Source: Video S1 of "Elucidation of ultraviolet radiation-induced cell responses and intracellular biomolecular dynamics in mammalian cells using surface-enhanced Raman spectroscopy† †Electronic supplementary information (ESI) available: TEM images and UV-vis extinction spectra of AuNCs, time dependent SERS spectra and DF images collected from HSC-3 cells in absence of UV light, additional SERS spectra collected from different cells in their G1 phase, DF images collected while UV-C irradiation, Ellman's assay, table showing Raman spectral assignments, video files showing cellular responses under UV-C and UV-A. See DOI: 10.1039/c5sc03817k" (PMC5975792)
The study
The authers load cultured human cells, cancerous (HSC-3, oral squamous carcinoma) and non-cancerous (HaCaT keratinocytes), with gold nanocubes and follow their response to UV light by SERS and dark-field microscopy.

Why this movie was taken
To follow cells and their nanocubes during continuous UV-C exposure (254 nm, about 554 µW/cm²). HSC-3 cells took up ~37 nm nanocubes carrying PEG, RGD and a nuclear localization peptide, meant to gather around the nucleus, and were synchronized in G1. It is a single dark-field panel with no fluorescent label: the red-orange signal is light scattered by nanocubes, so cell outlines may be faint. Printed clock 0 to 165 min, 22 frames; scale bar 20 µm; the axes show position and their values shift between frames, so the view may shift. Companion movies show no UV and UV-A (365 nm); this file could be one of those.

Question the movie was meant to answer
Do the cells and the nanocubes inside them move during the recording, and does their movement or appearance change over time?

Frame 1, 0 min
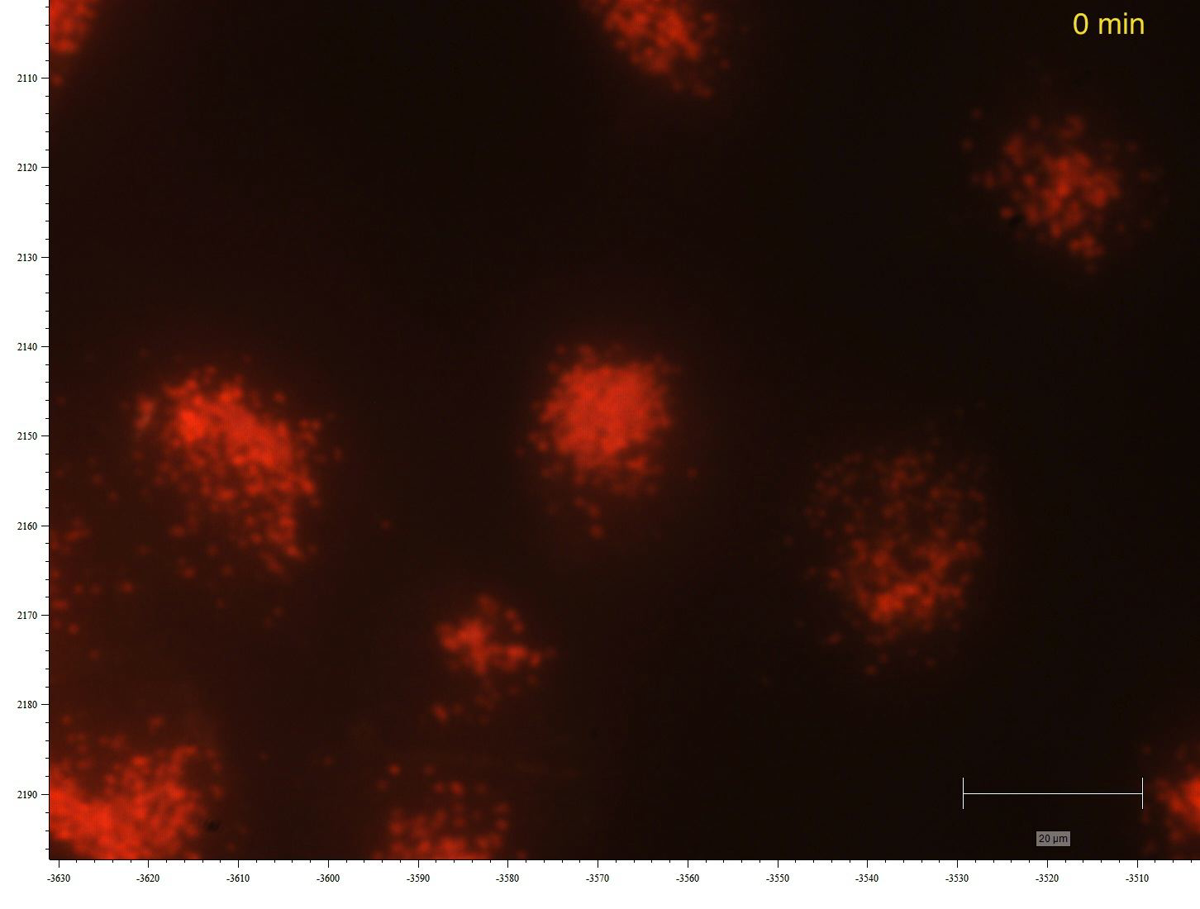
These HSC-3 oral carcinoma cells have swallowed gold nanocubes, which scatter light and act as tracers of the cytoplasm. The RGD peptide binds integrins at the surface and probably promotes endocytosis. In other cells, such cargo sits in endosomes and lysosomes that dynein carries along microtubules toward the nucleus, while kinesin pulls some outward. The nuclear localization peptide can engage importins, but coated ~37 nm cubes are near the nuclear pore's limit, so most should stay around the nucleus. Each resolvable spot is therefore probably a cube-filled vesicle or cluster rather than a single cube.

The recording asks whether cells keep crawling and shuffling this cargo. If this is the UV-C file, which the frame cannot confirm, 254 nm light will form pyrimidine dimers in DNA, block transcription and could lead to arrest or death.

At 0 min the cells are well loaded and separate, each marked by a granular cloud roughly 10–20 µm across. Their organization differs: the central cell packs its cargo tightly, its left neighbour holds a lopsided mass with scattered outlying vesicles, and the cell to the lower right has a sparser, broader distribution, denser on one side. These clouds suggest perinuclear gathering, but nuclei and cell edges are not visible, and a single frame cannot show motility.

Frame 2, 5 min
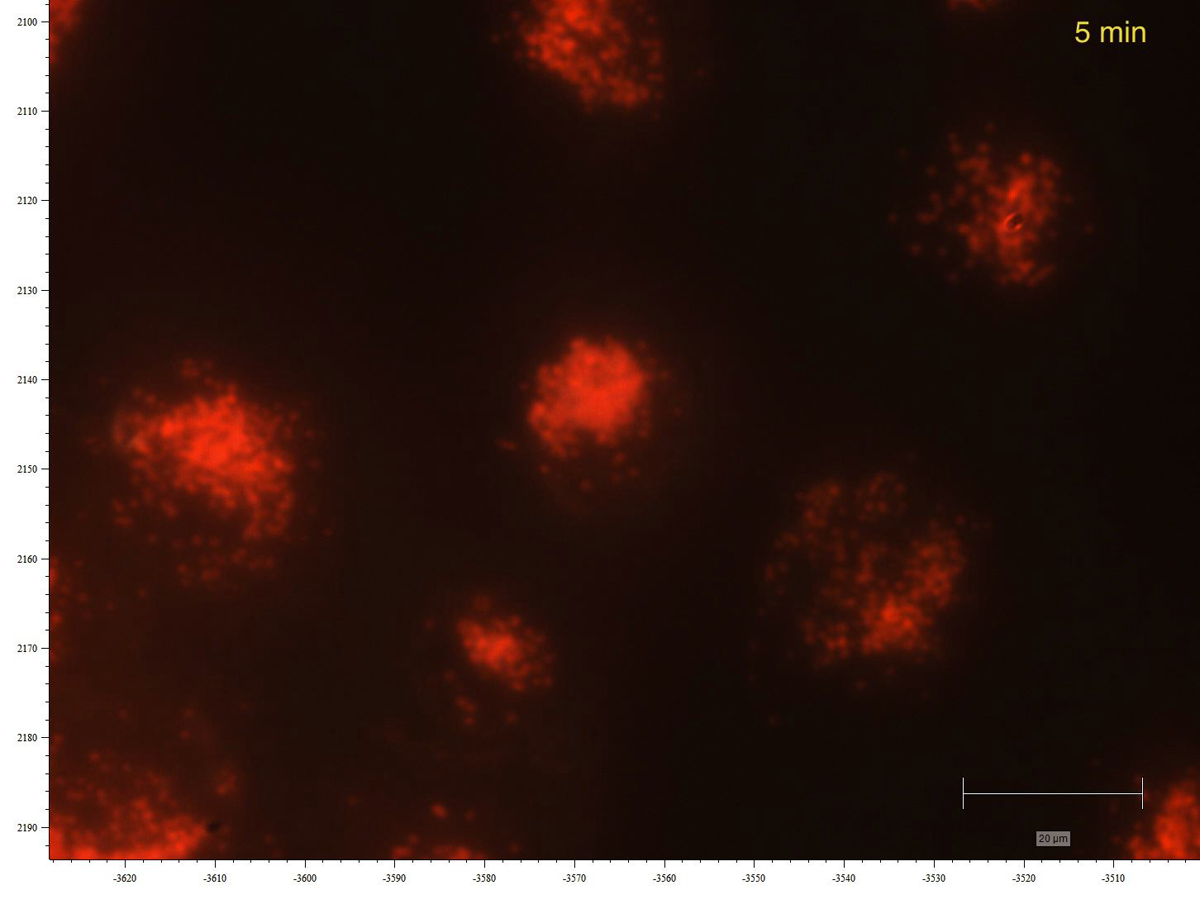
These HSC-3 cells are active: over 5 min neighbouring cargo clouds shift by different amounts, which movement of the view alone cannot explain. The central and upper-right clouds draw roughly 6 µm closer, and the top cell's cloud slides about 7 µm sideways relative to the central one, though the field edge cuts it and makes that distance less certain. The central and left clouds keep nearly the same spacing. These shifts exceed 1 µm/min, consistent with actomyosin-driven crawling, although with cell edges unseen, cargo moving inside a stationary cell could contribute.

The cells also rearrange their vesicles. The lower-right cell now carries its cargo in an uneven ring around a sparse interior, and the left cell has a denser mass with an arc of vesicles bordering an emptier patch. Those gaps may be nuclei excluding the cubes, supporting perinuclear rather than nuclear loading. Microtubule motors probably drive the reshuffling, though cell rotation or a focus change could produce similar patterns. The central cell stays tightly packed. Nothing yet indicates UV damage.

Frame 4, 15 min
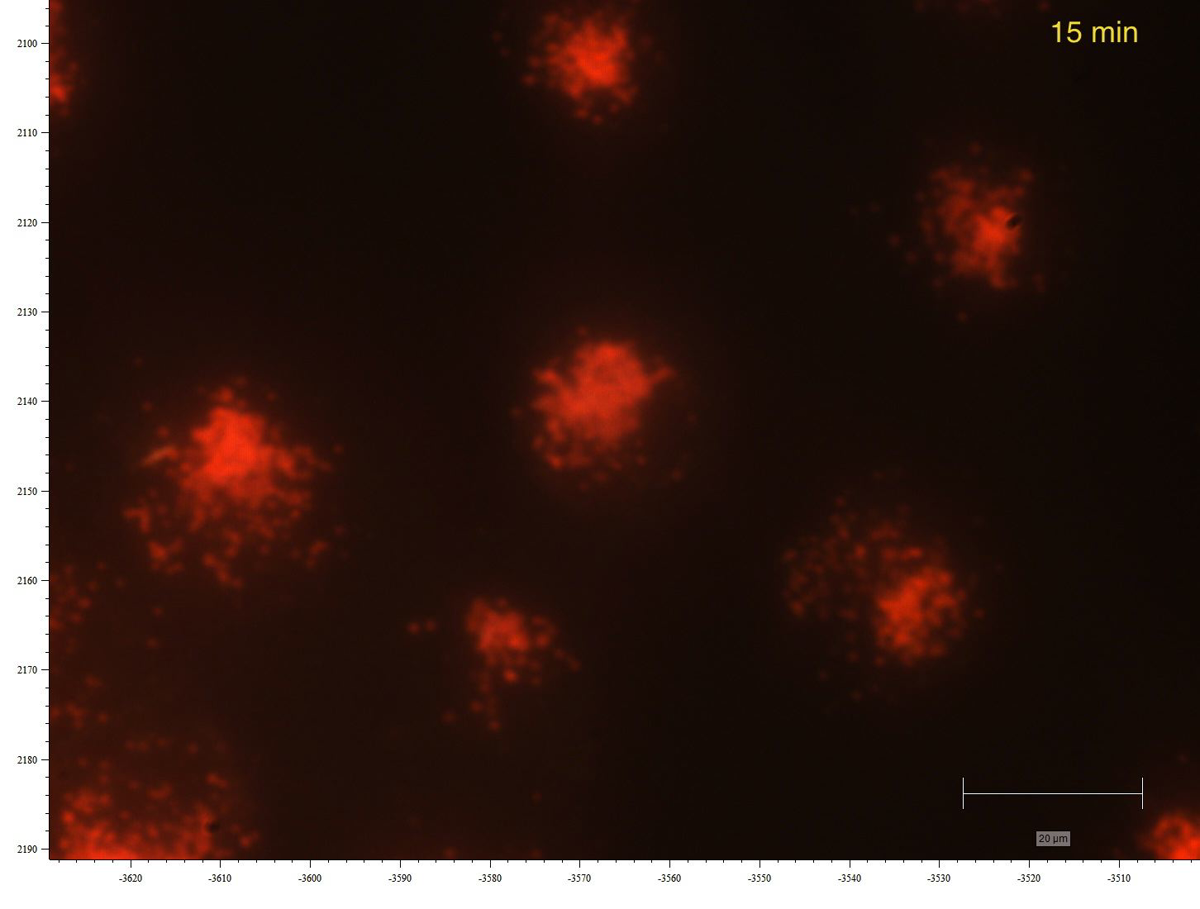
The cells keep transporting their nanocube cargo actively, and in several of them it gathers toward one point. The lower-right cell changes most: its uneven ring persists at first, then in the last 5 min gives way to a compact cluster on one side, with a sparse scatter opposite. The left cell narrows its dense mass and leaves short strands of vesicles fanning outward, and the top cell's cloud also tightens. This asymmetric gathering suggests dynein pulling vesicles toward the microtubule-organizing centre, though cell rotation or focus could contribute. The small lower cell does the opposite: a couple of vesicles now lie several µm out from its mass, consistent with kinesin-driven outward runs.

The upper-right cloud comes about 4 µm closer to the central one, mostly in the last 5 min and more slowly overall than before. As the lower-right gap has largely filled, my reading of it as a nucleus is now weaker. Motor transport needs ATP, so these cells probably remain energized, with no visible sign of UV injury.

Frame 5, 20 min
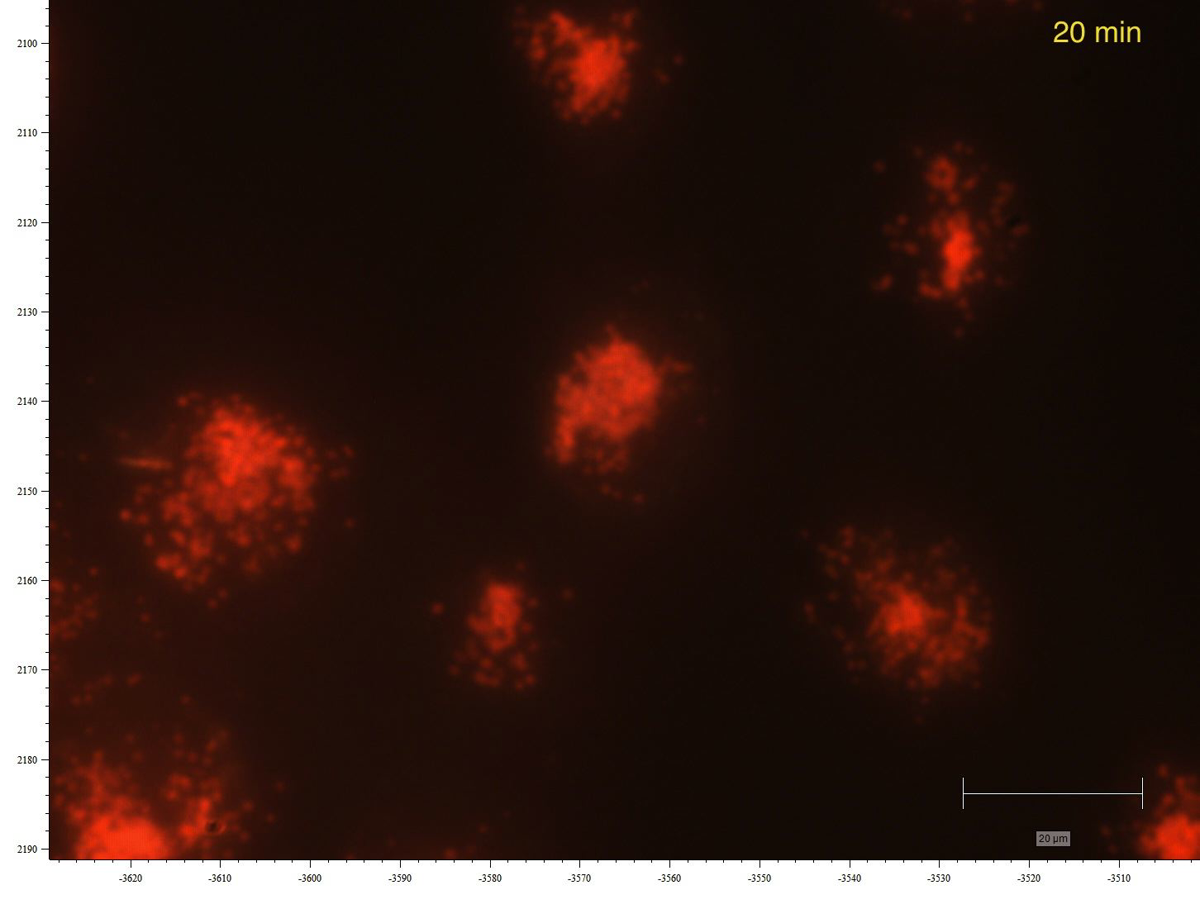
These HSC-3 cells keep reshuffling their nanocube cargo, but not all in the same direction. The upper-right cell draws much of its load into a narrow, dense core about 6 µm long, leaving separate vesicles and a small cluster around it. The core lies roughly 4 µm nearer the central cell, and the surrounding vesicles shift the same way by less, so crawling and internal transport probably both contribute.

The lower-right cell loosens its compact cluster and now has a smaller central focus amid widespread vesicles. The top cell also spreads out, and the left cell's strands give way to a rounder cloud. The gathering I noted at 15 min was therefore transient in these cells, which fits shifting dynein–kinesin balance better than steady collection, though rotation or focus could mimic it.

Beside the left cell, a smooth streak that was short and curved at 15 min is now straight and about 6 µm long. It shows no separate vesicles, so a thin cell process carrying cubes, or a rod-like cube aggregate, is at least as likely as vesicles lined up on a microtubule. The central cell stays packed, and nothing suggests waning motility.

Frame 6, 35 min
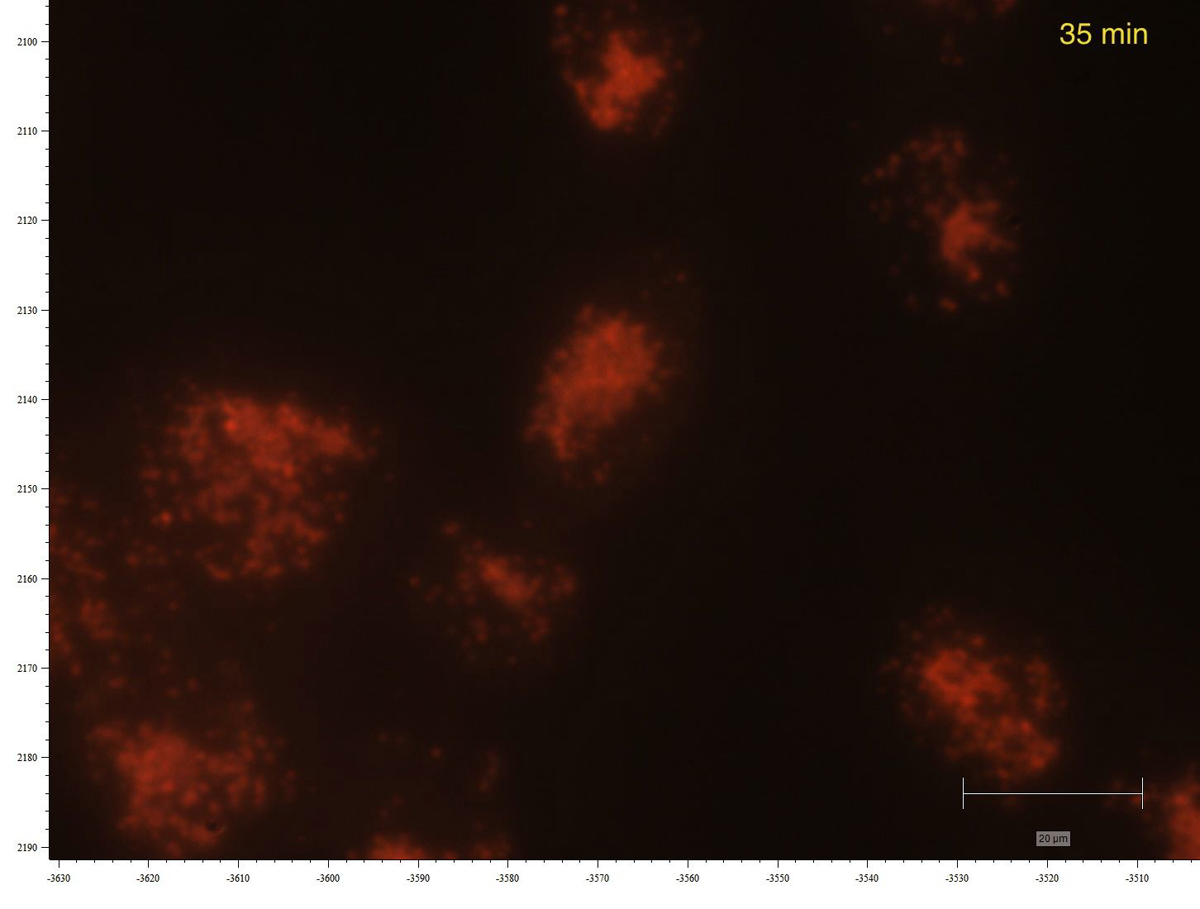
The HSC-3 cells keep crawling, and one now makes the clearest move so far. The lower-right cell's whole cloud travels about 13 µm away from the central cell in 15 min, roughly 0.9 µm/min. Because core and outlying vesicles go together, actomyosin-driven migration explains this better than cargo sliding inside a stationary cell. The lower-left cell also advances several µm into view, and the small lower cell's cloud moves about 3 µm toward the central cell.

Internal transport continues alongside. The small cell turns its upright mass into a wider, oblique one, the left cell loosens its dense mass into a broader cloud, and its neighbouring streak is gone. In the upper-right cell the core now flanks a sparse area edged by an arc of vesicles, possibly the nucleus. That core lies farther from the central cell although its cloud recedes only about 2 µm, so its earlier approach was probably partly internal.

Scattering dims in nearly every cell, mainly at long wavelengths. Defocus alone should dim all wavelengths, so a lamp or camera change is likelier than cargo loss, though looser clustering of the cubes could also do this. Motility shows no UV-like decline.

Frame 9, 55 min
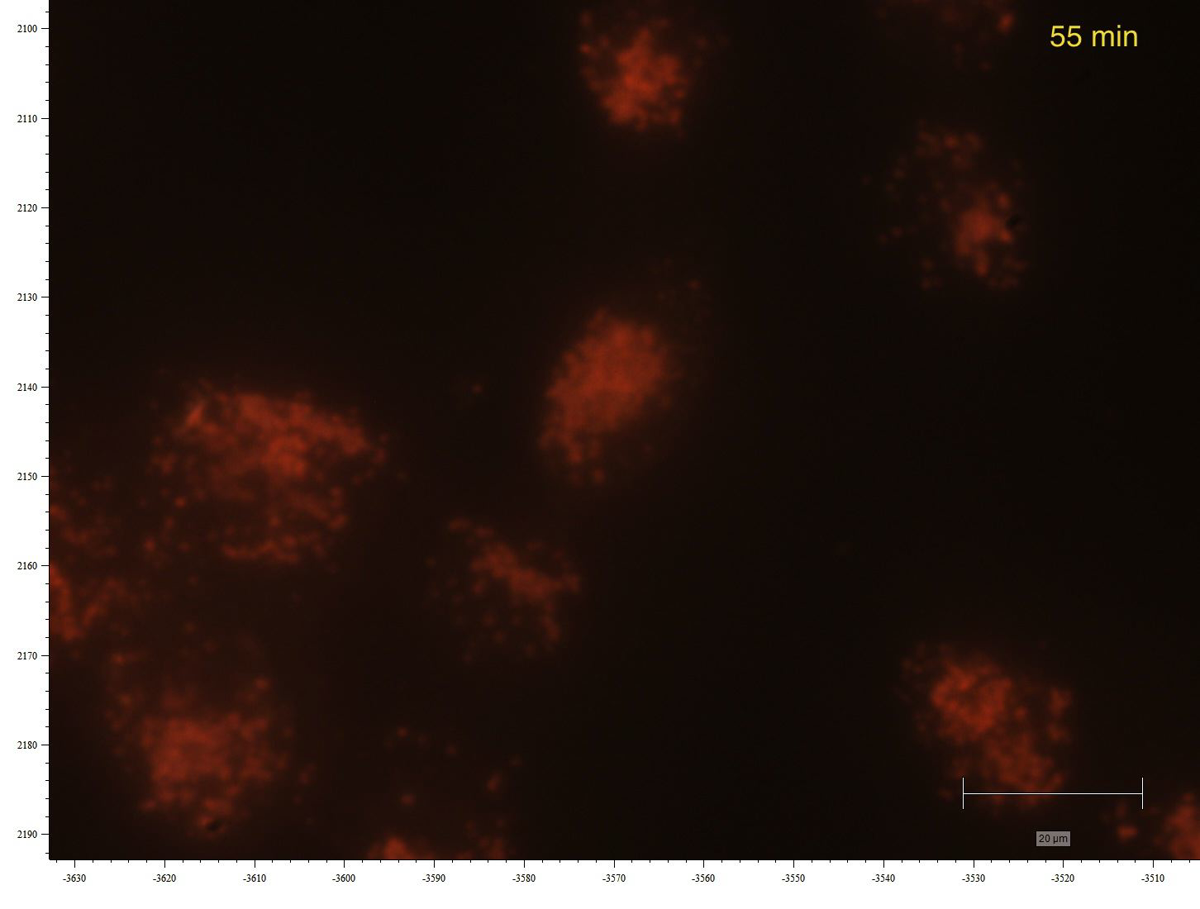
The HSC-3 cells come to a near standstill, first in crawling and then in cargo transport. The lower-right cell, which had moved about 13 µm in the previous 15 min, takes a last step of about 2 µm by 40 min. From 40 to 55 min no cloud changes its spacing from its neighbours by more than about 1 µm. In other cancer cells migration is intermittent, so this may be a pause, but so many cells slowing together also suggests a shared stress; UV injury is possible but cannot be separated from others here.

Motors probably reposition vesicles a little longer. By 40 min the small cell sharpens its central mass into an oblique bar, and the lower-right cell widens the gap between its dense knot and curved arm. By 50 min the left cell resolves into a dense band and a thinner arc across a sparse zone, perhaps a nucleus or other excluded organelle, and the top cell's lopsided mass becomes more even. Between 50 and 55 min the fine vesicle pattern in every cell stays almost unchanged, unlike any earlier 5-min step. The central cell stays packed, and no cell visibly collapses or fragments.

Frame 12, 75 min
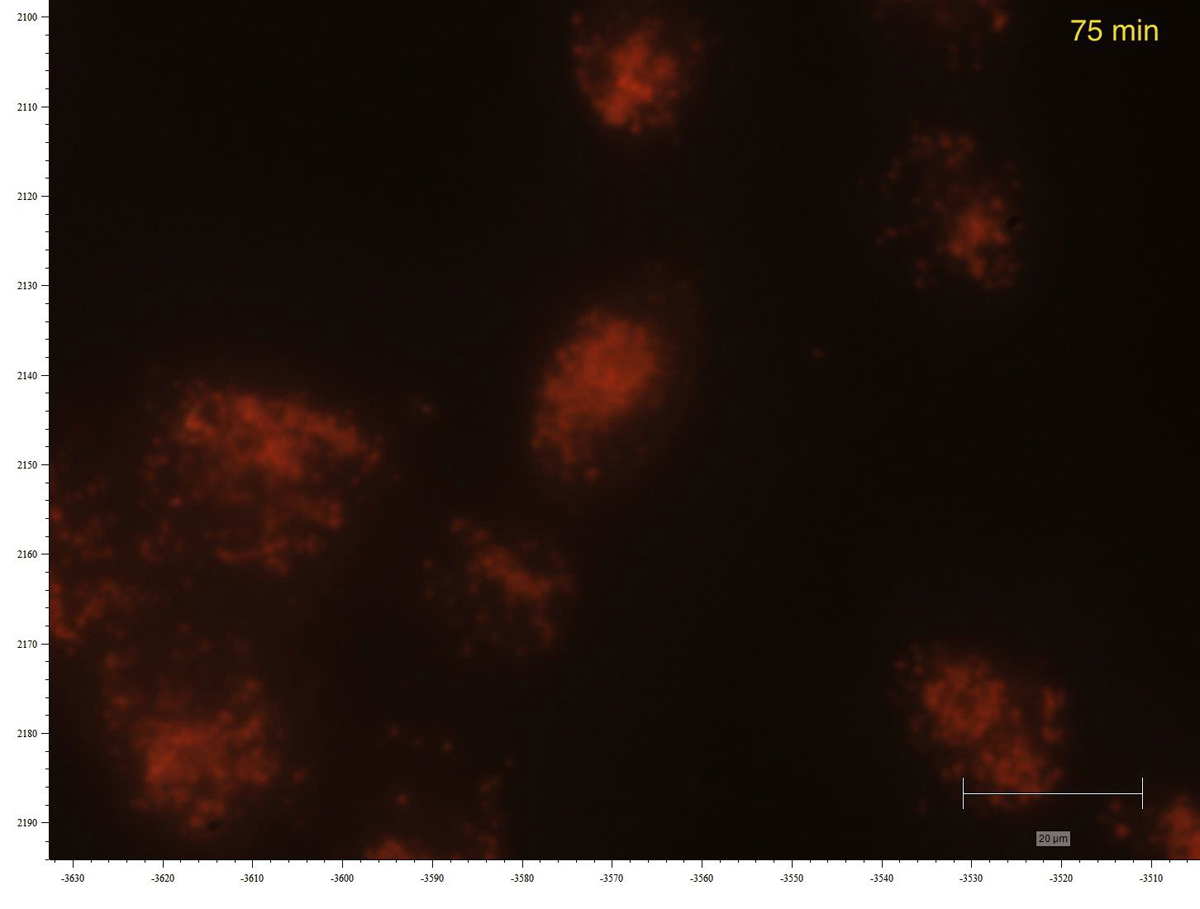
The HSC-3 cells stay still, both across the substrate and inside. Over 20 min they keep their spacing to within about 1 µm once a shift shared by the whole field is discounted. They also hold their cargo patterns: the left cell's band and arc, the small cell's oblique bar, the lower-right cell's knot and curved arm, and even the scattered vesicles around the upper-right core. Before 35 min, such patterns were remade within 5–15 min.

Because every cell stalls together and stays stalled, the intermittent pause I suggested at 55 min now looks less likely than a shared cause. Falling ATP, failing motors or a stiffening cytoplasm could each hold vesicles in place; in HeLa cells, ATP depletion makes the cytoplasm more elastic (PMC10209042). UV-C injury would fit, but cooling or illumination stress remain possible without a treatment label.

An isolated scatterer between the left and central cells jumps about 6 µm toward the left cell in the first 5 min, then stays within about 2 µm. Free nanocubes would diffuse away within seconds, so it is probably a cluster or debris caught on the substrate or on a thin process. No cell shrinks or fragments, so arrest precedes any visible apoptotic breakup.

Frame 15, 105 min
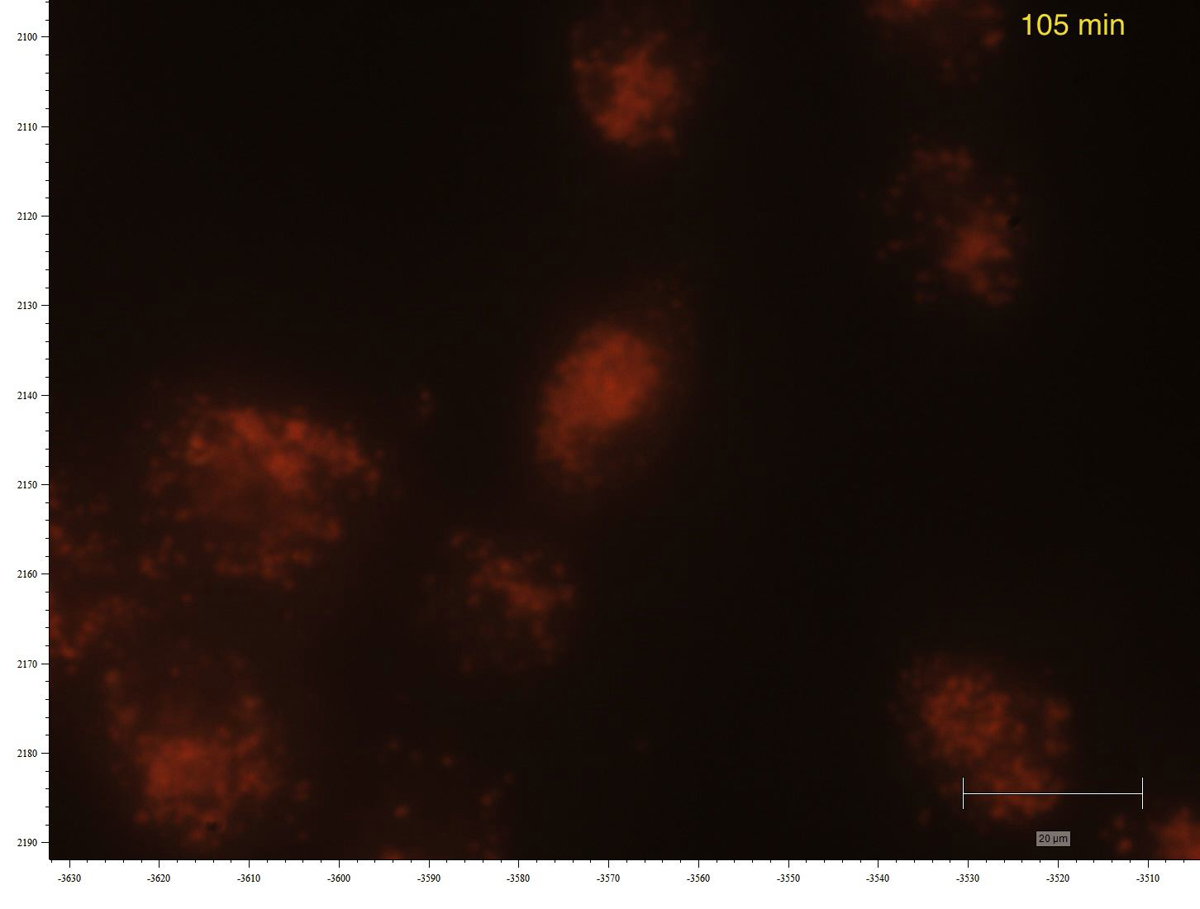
The HSC-3 cells remain stalled. Over another 30 min they keep their spacing to within about 1 µm, apart from a shift common to the whole field, and their cargo patterns persist: the left cell's band and arc, the small cell's oblique bar and the lower-right cell's knot and arm. An arrest now lasting about 55 min makes a brief pause in crawling still less likely. Motor transport and actomyosin activity have probably both failed, through energy loss or a stiffened cytoplasm, but UV-C cannot be confirmed as the cause.

The scatterer between the left and central cells starts to move again: about 3 µm one way by 85 min, then about 6 µm back between 95 and 105 min, while staying near the left cell. By 105 min it shows as two close spots. It may be a cube cluster tethered to a thin process, moving passively.

Vesicles look softer in every cell and dimmer in most, most clearly in the top cell and least in the central and left ones; focus drift could explain this. No cell visibly shrinks or fragments.

